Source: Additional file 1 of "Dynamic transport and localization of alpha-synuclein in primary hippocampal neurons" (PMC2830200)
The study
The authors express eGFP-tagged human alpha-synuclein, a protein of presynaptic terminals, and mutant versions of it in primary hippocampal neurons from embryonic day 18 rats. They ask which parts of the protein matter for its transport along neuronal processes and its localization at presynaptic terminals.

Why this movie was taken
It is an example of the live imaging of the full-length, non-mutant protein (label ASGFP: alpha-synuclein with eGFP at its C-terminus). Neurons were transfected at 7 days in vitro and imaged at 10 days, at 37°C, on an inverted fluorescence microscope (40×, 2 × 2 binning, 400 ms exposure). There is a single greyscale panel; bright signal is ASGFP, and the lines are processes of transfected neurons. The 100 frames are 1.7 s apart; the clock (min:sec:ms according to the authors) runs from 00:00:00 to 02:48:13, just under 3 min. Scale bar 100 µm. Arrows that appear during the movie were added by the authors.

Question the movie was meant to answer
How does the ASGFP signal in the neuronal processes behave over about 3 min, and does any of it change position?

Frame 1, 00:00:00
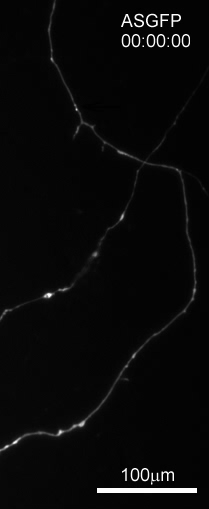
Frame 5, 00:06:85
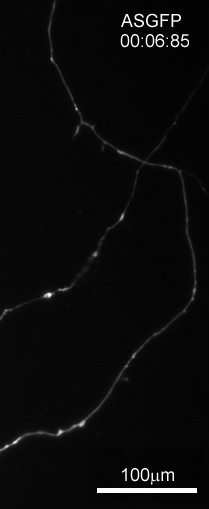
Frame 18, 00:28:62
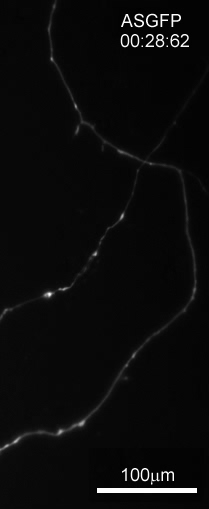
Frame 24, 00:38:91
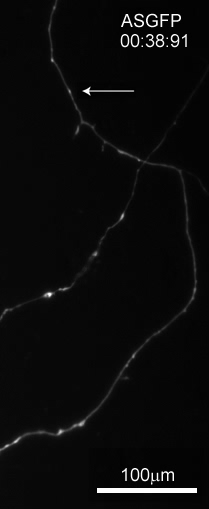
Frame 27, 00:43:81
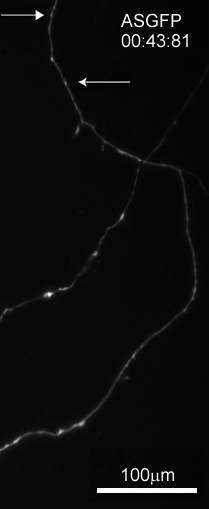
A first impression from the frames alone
The two directions of ASGFP traffic differ in speed and style: fast, nearly unbroken runs one way, slower run-and-park motion the other. Seen: sustained runs at about 4 to 6 µm/s all head from the far end toward the large varicosities (early dim carriers, the carrier entering near 41 s, the one entering near 139 s). Clusters going the other way usually move at 1 to 4 µm/s and park for many seconds. A dim spot entering near 87 s is the exception: it goes the fast way but creeps and parks. Known: axonal microtubules mostly share one polarity, so opposite directions normally mean kinesin one way and dynein the other. Inference: there may be two carrier classes, for example different membrane compartments or motor teams, rather than one cargo moving back and forth. The ratio between directions doesn't depend on the scale bar. It rests on one axon and few carriers, with the soma out of view.

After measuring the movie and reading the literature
Fast runs seen one way in one axon
In one nerve fibre, 5 of 9 tracked protein packets going one way made fast runs and none of the 3 bright clusters going the other way did, but at least 4 of those 9 crept or paused, so too few packets were seen to say that direction sets the style.

What cannot be tested comes first: there is no second movie, the soma is out of view, and no motor or membrane marker was imaged. The claim that direction sets the style of alpha-synuclein traffic therefore rests on one axon.

In that axon, I straightened the process into a kymograph and followed nine downstream segments, toward the large varicosities, and three bright upstream clusters. Sustained fast motion appears in 5 of 9 downstream segments and 0 of 3 upstream clusters. The upstream clusters move at about 3 pixels per frame and are nearly still in 46-79% of windows. In the stretch both share, moving medians are 7.3-7.6 and 2.8. Drift is negligible.

Several results count against a rule. At least 4 of 9 downstream segments pause or creep, and only five downstream tracks enter the shared stretch, two of them creeping. By track, Fisher's p is 0.205 with 5- and 7-frame windows and 0.17-0.46 if linked segments are merged; only noisier 3-frame windows give 0.018. Removing the single brightest carrier lowers the fast share from 57% to 39%. A search for fast upstream carriers found no sustained one, and would have found spots half as strong as the dim downstream carriers, but not spots at amplitude 0.3; a five-frame upstream streak is unresolved.

The quoted 4-6 µm/s is probably too high. The movie's bar implies about 1 µm per pixel, whereas Fig. 5A shows the same axon at about 0.51 and Methods give 0.526. Fast runs become about 2.2-2.9 µm/s, near the paper's mean of 1.85. The ratio between directions is unchanged.

What this may mean is inference. Brightness does not consistently sort speed, and local axon state does not either, since both styles share one stretch. A mixed population of ordinary carriers, undersampled upstream, fits best. Opposite motors for opposite directions are reasonable but untested here, and I put a true direction rule in this axon at about 25%.

The source paper already plots the upper part of this axon and describes the fast, continuous particle and its pausing, splitting opposite (Fig. 5). It pools speeds (Fig. 7), counts particles without direction (Fig. 8), and says it could not separate anterograde from retrograde. A later study marked the soma side and plotted alpha-synuclein speeds by direction at the same age. What remains new is small: the counts by direction, the dim fast carriers in the lower axon, and the scale mismatch.

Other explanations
1. True directional asymmetry in this axon (different motors or compartments per direction). Seen for it: 5 of 9 vs 0 of 3 segments; no upstream window above 5.5 px/frame (5-frame windows, s<240). Against: at least 4 of 9 downstream segments pause or creep; tests mostly non-significant; two unresolved faint upstream streaks. About 25%.
2. One carrier class switching state. For: R5, R7, L1-L3 alternate. Against: the upstream clusters never reach R1's speed. About 7%.
3. Artefact of drift, timing or detection. Against: drift at most 0.3 px; injections recovered at 0.45 and above. For: tracks are hand-seeded, and fainter upstream spots (0.3) were not recovered. About 3%. The quoted 4-6 µm/s is probably a scale-bar error. Also, eGFP alone gives about 1.3 motile particles per 100 µm against 3.0 for ASGFP (Fig. 8), so some tracked particles need not reflect specific synuclein binding.

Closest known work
Nearest: PMC2830200 (opened), same axon and same two-particle contrast in Fig. 5. Left as new: only the count by direction, the dim fast carriers in the lower axon, and the scale-bar discrepancy.
PMC8576889 (opened, passages): alpha-synuclein-GFP, hippocampal neurons at 10 days, soma side marked, anterograde and retrograde counts and mean velocities plotted separately over 27 control kymographs. Same cargo and age; passages read compare drug with control, not one direction with the other.
PMC5703968 (opened, passages): mCherry-alpha-synuclein in DRG neurons by direction, mean about 0.7 µm/s; lower co-migration with dynein and LIS1 when retrograde. Different neuron.
PMC5132087 (opened, passages): BACE1 1.40 vs 1.31 and NMNAT2 1.21 vs 1.01 µm/s anterograde vs retrograde; other cargo, small differences.
PMC1180452 (opened, passages): BDNF-GFP, 59% anterograde vs 23% retrograde puncta, mean speeds not markedly different by direction.
PMC10657820 (opened, passages): recycled synaptic vesicles, fast and slow states with direction-dependent capture.
PMC4650722 (opened, passages): synaptophysin transport under synuclein overexpression; no directional comparison in the passages read.

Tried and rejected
Drift, splices and overlaid arrows as the cause: not supported. First kymograph script failed on indexing. Unmasked line filter was partly driven by the bright slow tracks; repeated with masks, shuffled nulls and injected spots. Tracking bias from using different filtered signals for the two directions: repeated with one common signal and 3, 5, 7-frame windows; fast and slow counts hold at 5 and 7 frames, but at 3 frames R5, R7 and R9 also pass the fast cut. R1 as the sole driver: removing it weakens but does not abolish the same-stretch difference (39% of windows still fast). Brightness as the cause of speed: no consistent relation. Upstream streak at frames 1-5: p about 0.0003 when chosen by eye, only at the null 95th percentile in the full search, not evident in brightened frames.

